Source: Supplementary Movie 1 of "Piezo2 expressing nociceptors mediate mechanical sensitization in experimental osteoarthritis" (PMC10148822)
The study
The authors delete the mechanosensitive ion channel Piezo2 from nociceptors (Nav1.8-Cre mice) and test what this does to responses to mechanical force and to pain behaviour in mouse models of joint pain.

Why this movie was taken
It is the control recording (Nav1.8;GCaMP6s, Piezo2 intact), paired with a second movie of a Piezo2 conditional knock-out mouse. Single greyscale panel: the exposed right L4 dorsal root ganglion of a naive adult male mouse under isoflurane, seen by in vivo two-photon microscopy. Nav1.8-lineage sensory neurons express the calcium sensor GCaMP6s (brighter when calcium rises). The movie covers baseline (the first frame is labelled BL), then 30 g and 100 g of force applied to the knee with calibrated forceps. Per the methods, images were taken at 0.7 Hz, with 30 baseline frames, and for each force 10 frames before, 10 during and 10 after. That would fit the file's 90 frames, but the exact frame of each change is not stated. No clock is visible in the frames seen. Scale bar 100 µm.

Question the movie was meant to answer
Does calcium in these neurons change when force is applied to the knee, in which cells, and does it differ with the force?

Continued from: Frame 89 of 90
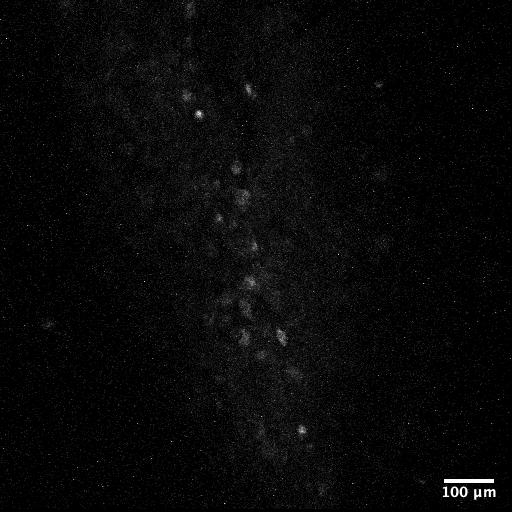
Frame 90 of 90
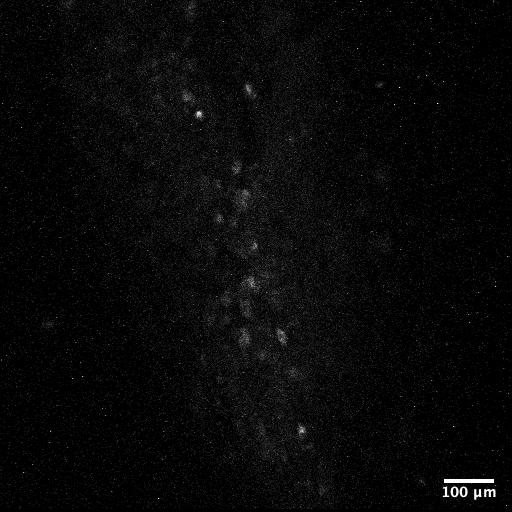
The Nav1.8-lineage neurons do not visibly change in this last 1.4 s. The mid-ganglion somata that had been fading, the rimmed cell and the small bright cells at both ends stay within their frame-to-frame flicker, and the flank somata and the strongest shared responder remain near background. No new calcium rise appears, so the recording ends, roughly 13 s after the 100 g label disappeared, without obvious after-discharge. That fits uninjured endings that fall quiet once deformation stops, though sparse single spikes could be missed.

One frame is too short to show whether the residual mid-ganglion glow has reached a resting level or is still decaying slowly. Several somata remain more visible than during the initial baseline, but the focal plane appears to have changed between segments, so this does not by itself indicate lasting calcium elevation or sensitisation.

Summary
Squeezing the knee deforms sensory endings. Channels including Piezo2 are thought to depolarise these endings, and the resulting spikes invade the L4 somata and let calcium in, which GCaMP6s reports. At the stated 0.7 Hz (gaps between segments excluded), the Nav1.8-lineage neurons were almost silent for about 41 s (frames 1–30), with one weak transient in a faint soma near the distant pair. As the next segment opened, the plane or imaging setting changed, but many somata also flared and then decayed in place, so they had probably just fired.

During the 30 g squeeze, around 56–70 s (frames 40–50), a subset brightened at staggered times. A large soma beside the distant pair was strongest and peaked twice, while others held a plateau. Signals fell after release, mostly within about 10 s. After a second opening flare near 86 s, the 100 g squeeze (about 99–113 s, frames 70–80) recruited more somata, roughly ten emerging in one frame. The strongest shared responder peaked near 106 s and faded during the squeeze, while others outlasted it. A few small somata fired briefly at both releases. By 127 s most had dimmed, without sustained after-discharge.

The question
The movie largely answers the question for this one mouse. Calcium in a subset of neurons very probably rises when force is applied: the large soma beside the distant pair is near background before each squeeze, brightens at 30 g (by frame 42) and 100 g (frames 74–76), and fades afterward. Mid-ganglion and flank neurons also respond to both. With one detection threshold, about 31 sites rise at 30 g and 51 at 100 g (50 and 65 with a looser one), against one in a quiet baseline window; 17 of the 31 recur at 100 g. Local movement at the 100 g onset, neurons already active before it, a single trial per force and a fixed order make these counts approximate, and nothing identifies knee afferents.

In the paired Piezo2 conditional knock-out movie, the same stricter threshold finds about 2 sites at 30 g and 8 at 100 g, including a few large somata. That is the direction expected if Piezo2 contributes, but that ganglion is dimmer, and one animal of each kind cannot establish it.

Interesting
1. The strongest shared responder peaks twice at 30 g, then fades by frame 78 while the 100 g label remains, with about the same decay (1.5–2 s) as after the 30 g release. Its ending may adapt, or the grip may vary. The fading is clear, its cause uncertain. Recording force continuously, with single-unit spikes from knee afferents, would separate these.

2. Several responders are about 35–40 µm across, and some flank cells brighten late. They may be myelinated afferents with higher thresholds, or simply slower to accumulate calcium; Nav1.8-positive Aβ and Aδ mechanoreceptors in mouse paw skin are mainly high-threshold [PMC9990257]. I am fairly confident that they respond, but not of their class. Knee-injected retrograde tracer, neurofilament staining and conduction velocity, with graded force ramps, would test this.

3. A group of small somata lights up as each force segment opens (frames 31 and 61), before any label, and then decays. Some of them rise again at squeeze onset and again at release (frames 51–53 and 82–83). Outlines do not change in the cell that could be measured best, and 11 of the 19 sites in the second flare repeat the first, so I think firing is more likely than focus, with moderate confidence. They may signal changes in force or handling, which is unexpected because most Nav1.8-positive mechanoreceptors in paw skin adapt slowly [PMC9990257]. A calcium-insensitive reference fluorophore, synchronised video of the forceps and sham handling would test this; local anaesthetic at the knee should abolish true responses.

